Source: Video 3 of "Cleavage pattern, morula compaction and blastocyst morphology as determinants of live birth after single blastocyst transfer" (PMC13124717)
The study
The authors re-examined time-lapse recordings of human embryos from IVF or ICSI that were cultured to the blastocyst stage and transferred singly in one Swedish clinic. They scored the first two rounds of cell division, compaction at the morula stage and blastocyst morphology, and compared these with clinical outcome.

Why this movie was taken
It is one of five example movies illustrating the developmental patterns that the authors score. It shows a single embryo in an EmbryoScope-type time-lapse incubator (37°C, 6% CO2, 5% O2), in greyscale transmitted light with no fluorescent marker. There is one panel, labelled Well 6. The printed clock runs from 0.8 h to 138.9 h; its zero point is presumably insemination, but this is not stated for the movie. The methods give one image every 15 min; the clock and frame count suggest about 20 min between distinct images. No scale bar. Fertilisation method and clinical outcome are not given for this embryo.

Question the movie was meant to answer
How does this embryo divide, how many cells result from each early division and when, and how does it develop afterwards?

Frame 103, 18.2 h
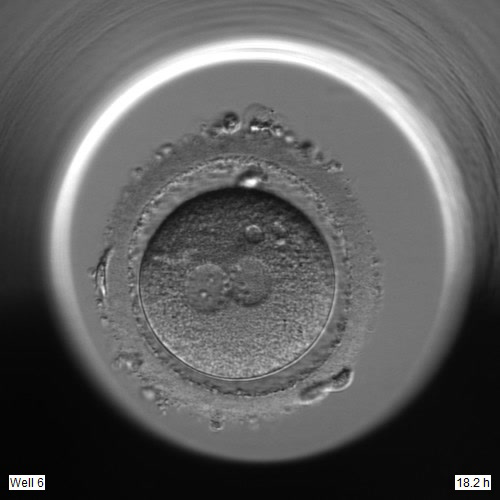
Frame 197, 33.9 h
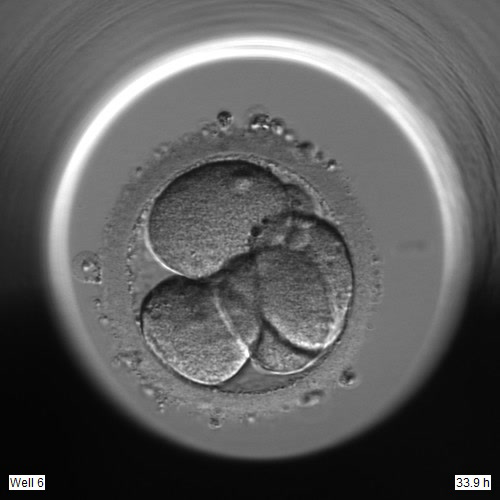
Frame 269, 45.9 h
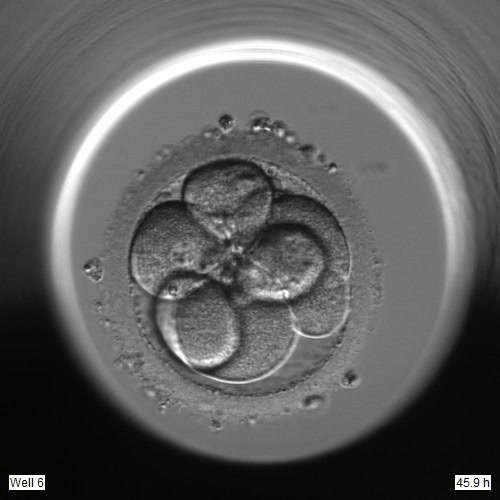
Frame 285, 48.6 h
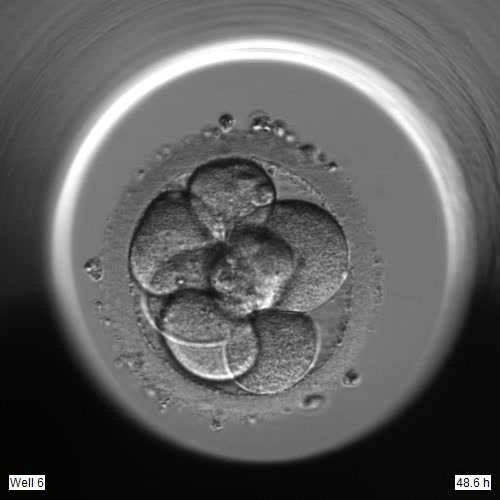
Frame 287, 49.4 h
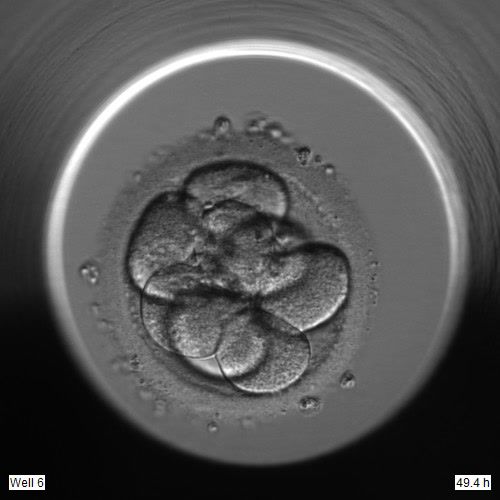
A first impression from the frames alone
One half of the zygote splits again within about two hours while its sister keeps a normal cycle. Frames: one cell at 20.9 h, two similar cells by 21.3 h, three by 23.3 h, four only by 33.9 h. The extra split affects only the half nearer the polar body, and the other half waits about 12.6 h. Established knowledge: a two-hour gap is too short for an ordinary cycle. Inference: this fits a tripolar or two-part spindle whose second furrow closed late, with only two real genome shares on one side, better than a general loss of cycle control, because the sister's clock looks normal. One member of the pair may hold few chromosomes or none.

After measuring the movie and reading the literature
One half of the egg divides twice early
After a normal-looking first division, one of the two cells of this single human embryo split again within two hours while the other waited about half a day, which is the 'rapid cleavage' fault that the authors describe; its cause cannot be seen in the film.

The cause of this event cannot be tested here. The movie has one focal plane and no marker, and nuclei are not reliably visible even during the ten-hour three-cell stage, so failing to see them between the two cuts is no evidence. What follows separates what is seen from what is guessed.

Seen, in 1 of 1 embryo: the zygote cuts into two similar halves at 21.3 h on the printed clock. After five kept images as two plain cells, the half nearer the polar body furrows, and by 23.3 h it is two large cells. Its sister does not cut until 33.9 h, 12.6 h after its birth. One member of the new pair is two-lobed for a while and then smooths, and another embryo shows a passing lobe after its own first cleavage, so contractions alone can imitate a cut briefly. The split scored here persists.

This is already reported. The paper cites Video S3 for rapid cleavage, a second division of one cell within five hours, and the caption gives the same sequence. The file numbers are not fully reliable: Video2 and Video4 decode to the same film, and Video1 does not look like its caption. Video3 does fit its own. None of the 3 distinct other embryos shows a lasting rapid split, but they were chosen for other patterns and only sampled.

Guessed: the authors and an earlier study blame a division too fast for DNA to be copied. The first reader proposed one faulty mitosis with a late second furrow. I lean that way, at about even odds, because two hours leaves little time to rebuild and dismantle a nucleus, and because only 1 of 5 human zygotes with multipolar segregation cleaved directly into three or more. A cut without chromosomes is a serious rival. The sister's normal clock favours none of these, and the claim of two genome shares is untested. An older paper already groups such short intervals with three-way cleavage.

One loose end: one member of the pair divides at 36.9 h, the other apparently only near 49.4 h, when the picture also shifts. That would fit an uneven genome share, but the lineage is inferred through overlapping cells. My size estimates cannot help: they give the undivided sister 0.42, then 0.60, then 0.38 of the zygote. Verdict: the event is confirmed and ordinary for its class, and its mechanism is open.

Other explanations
(1) A true second mitosis without DNA replication, as the source paper and PMC10772106 explain rapid cleavage: about 20%. Against: needs nuclei to form and break down within 2 h; not testable here because nuclei are not visible. (2) Cytokinesis with no chromosome division, leaving one member of the pair empty or nearly so: about 25%. For: anuclear blastomeres occurred in 9 embryos (36%) of the bovine multipolar set (PMC9528162); passing lobes here and in Well 2 show cortical contraction at this time; the right member seems to divide very late. Against: the left member divides about on time and the right one probably divides eventually, though a later furrow alone would not prove a nucleus. (3) All three cells from one furrowing event, hidden by overlap: about 3%; against, two plain cells in five kept images. (4) Fragment, artefact or misread overlap: about 2%; against, three large cells persist for 10 h.

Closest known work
Nearest: PMC13124717 (source, opened): same pattern, most likely this same embryo; differs only in mechanism (missing replication). PMC10772106 (opened, passages): rapid cleavage in 66 of 835 blastocysts, one blastomere dividing again in under 5 h, same explanation. PMC5132229 (opened, passages): counts intervals <=5 h and abrupt three-way cleavage together as direct unequal cleavage, so the link of short intervals to abnormal mitosis is already in print. PMC5575028 (opened, passages): tripolar mitosis partitions the human genome; three-way cuts, not a 2 h gap. PMC11199590 (opened, passages): human multipolar segregation, 1 of 5 with direct cleavage. PMC9528162 (opened, passages): cattle, anuclear blastomeres and separate parental spindles; no 2 h two-step case found in passages read. PMC4831697 (opened, passages): 65.5% of directly cleaved blastomeres in 5-6-cell embryos did not enter the next cycle. Left as new: at most the late division of one member of the pair, inferred in one embryo.

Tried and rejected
Contrast-enhanced search for nuclei at the two-cell stage: pronuclei clear at frame 103, nothing reliable later, even in the 10 h three-cell stage, so the negative does not count. Transient fourth lobe at 24.3-25.9 h: not a lasting cell. Reading the right member as undivided until compaction: dropped, because it shrank between 48.6 and 49.4 h. Ellipse volumes: sister not conserved, too crude. Video4 as an independent control: same decoded frames as Video2. A search for the PLK4 tripolar paper did not return it.

